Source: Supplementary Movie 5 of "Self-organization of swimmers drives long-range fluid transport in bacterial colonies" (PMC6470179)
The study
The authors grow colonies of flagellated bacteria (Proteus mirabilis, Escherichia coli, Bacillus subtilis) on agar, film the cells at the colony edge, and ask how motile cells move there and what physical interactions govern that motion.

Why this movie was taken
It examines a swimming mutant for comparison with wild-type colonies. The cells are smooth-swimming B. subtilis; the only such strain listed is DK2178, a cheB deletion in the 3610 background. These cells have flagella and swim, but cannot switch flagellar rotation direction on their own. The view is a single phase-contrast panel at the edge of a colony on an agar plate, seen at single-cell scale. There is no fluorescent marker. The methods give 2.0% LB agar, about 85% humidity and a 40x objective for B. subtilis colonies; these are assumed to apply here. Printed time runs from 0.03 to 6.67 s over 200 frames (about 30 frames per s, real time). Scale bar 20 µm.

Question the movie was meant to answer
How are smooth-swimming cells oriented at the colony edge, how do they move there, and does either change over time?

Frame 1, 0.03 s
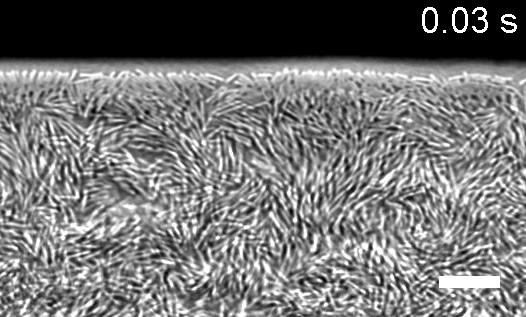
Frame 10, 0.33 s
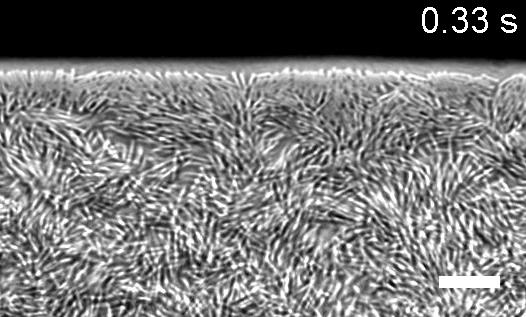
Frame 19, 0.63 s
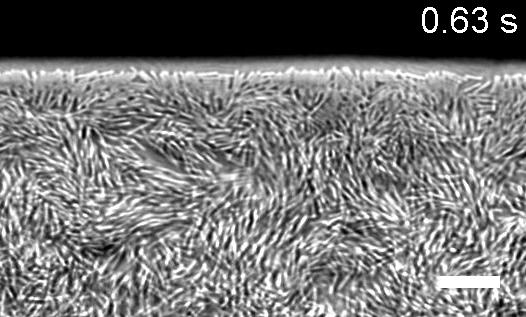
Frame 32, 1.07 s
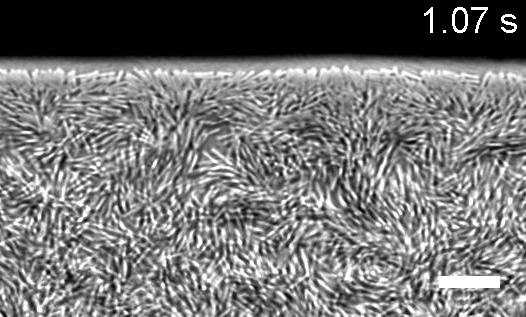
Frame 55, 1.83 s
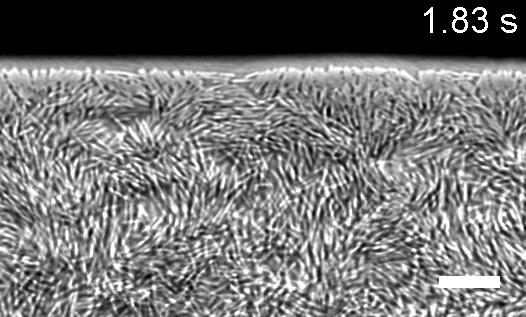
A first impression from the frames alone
Nearly stationary upright groups sit beside a fast-moving interior. Outward-pointing groups stay in place, two of them for about 6 s according to the notes, while cells a few body lengths inside reorganise within tenths of a second. Flat cells between the groups slide at about 10-30 µm/s, so the boundary does not stop all swimming. Failure to switch probably makes it hard to leave an outward collision. Lost flagellar rotation, non-motile edge cells, thin-film drag or other effects of cheB deletion remain possible. Thrust in the upright cells is not visible.

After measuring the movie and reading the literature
Smooth-swimming bacteria jam at the colony rim
At the edge of one colony of Bacillus mutants described as unable to switch swimming direction, groups of outward-pointing cells hold their place for seconds while cells further in churn past, but most cells lying flat along the edge are slow too, and the paper already reports this jamming.

The tests that would decide the cause cannot be run here: there is one mutant colony, one wild-type colony, no complemented or motility-null edge, no flagellar label and no film measurement.

What is seen is a slow rim around a fast colony. Following the edge, texture 2.5-4 um in keeps 92% correlation between frames, against 12% at 19-29 um. Of 1067 block-frames with edge-normal cells, 82% move along the edge below 3 um/s. The far-left pack stays upright in all 200 frames at all 4 sampled positions; the bulge is upright in 97-98% of frames but its longest unbroken run is 3.5-4.2 s (pictures). The 6 s figure depends on the cut-off: 7, 3 or 0 of 44 positions exceed 6 s unbroken as the threshold rises, and none does at 7-12 um.

The other half of the observation is wrong as a general statement. Of 1560 flat block-frames only 13% exceed 10 um/s and 55% are below 3. Tracked texture stays within 2 um for over 2 s in 20 of 83 upright starts and 5 of 21 flat starts. Whether individual cells stay or are replaced is unresolved: two trackers disagree.

Wild type differs in the only movie available. Its rim streams at a mean of 28 um/s. No normal run passes 2 s at 0 of 50 positions, against 14-18 of 44 in the mutant, and letting patches drift gives 0 of 27 lasting the window against 9-15 of 25-29. The contrast weakens at a stricter threshold. Wild type does have brief upright clusters.

The source paper reports this: jammed clusters 'frequently formed at the edge', citing this movie, attributed to inability to switch, with near-zero edge speed in Supplementary Fig. 3B and 'presumably' in the review file. The cause is untested. One isolated wild-type cell turns along the edge in about 0.35 s without visible reversal, and E. coli delta-cheY cells back out of jams without switching (PMC7326100), so lack of switching need not trap a cell. A poor wetting film is a serious rival: wild-type P. mirabilis rims are also slow for hours before their rings start (Fig. R4). Thrust is not visible.

Verdict: the rim jam is real in this movie, partly misdescribed, and already in the source paper. Only durations and speed by orientation, from one colony, are left as new.

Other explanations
1. Unsuitable wetting film or meniscus drag in this colony, about 35% as main cause. For: rim slow at either orientation; mobility rises smoothly with depth; Peer Review Fig. R4 shows P. mirabilis rims averaging only about 1.5-5 um/s for hours before jumping to about 10-11, without any mutation, which the paper assigns to water content, surface tension and film formation. Against: some mutant rim blocks exceed 10 um/s; wild-type B. subtilis streams in its single movie. Film thickness unmeasured.
2. Non-motile or sessile cells at the rim, about 10%. For: no flagellar label, thrust unseen. Against: streaks start and stop, though neighbours could push them.
3. Other effects of cheB deletion, or colony-to-colony variation, about 7%: one movie per strain.
4. Artefact, under 3%: cells resolve by eye, and the code sees motion in wild type.
5. Outward push: normal places protrude slightly (r=0.29, shift p<0.01 at 7-12 um; r=0.23, p=0.49 at 3.5-7 um); rate of bulging p=0.06 and 0.16. Confounded by curvature; no evidence of thrust.

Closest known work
PMC6470179 (opened): nearest; same movie, jammed clusters and proposed cause. Left over: cluster durations and speed by orientation, i.e. numbers only.
PMC7326100 (opened): E. coli delta-cheY swarm; smooth swimmers jam, then reverse without switching in about 0.5 s, about every 2.5 s. Different species, gene and surfactant-supplemented swarm; there jams resolve.
PMC7298715 (opened): swarming B. subtilis lowers tumble bias from 0.24 to 0.048; no edge jamming in the passages read.
PMC9637202 (abstract only): active nematic with a wall boundary layer; analogy only.

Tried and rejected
My earlier claim that members turn over while the pack persists: withdrawn as shown, because peak tracks and template tracks disagree. Fixed-position runs disfavour drifting wild-type patches; repeated with moving patches, and the contrast held at Q>0.1 and 3.5-7 um, 0 of 27 v 9-15 of 25-29, but was weaker at Q>0.3 (0 of 11 v 6 of 13, 2 of 20, 4 of 17) and at 7-12 um, Q>0.3, both strains are near zero (0 of 2 v 0 of 14, 1 of 17, 0 of 18). Template tracks last longer in wild type (48 of 64 over 2 s) than mutant (19, 25, 27 of 56), but 0 of 64 wild-type tracks stay within 2 um for 2 s against 7, 13 and 11 of 56; tracks can also slip between cells. Block texture beyond 1 s is at the shuffled baseline (0.35 v about 0.35). Zero-shift correlation in the wild-type rim is contaminated by static halo. Stage-drift test failed (error 0.997). The orientation index depends on halo removal and cut-off. Wild-type bar taken as 3.0 px/um in a check, measured 3.05.

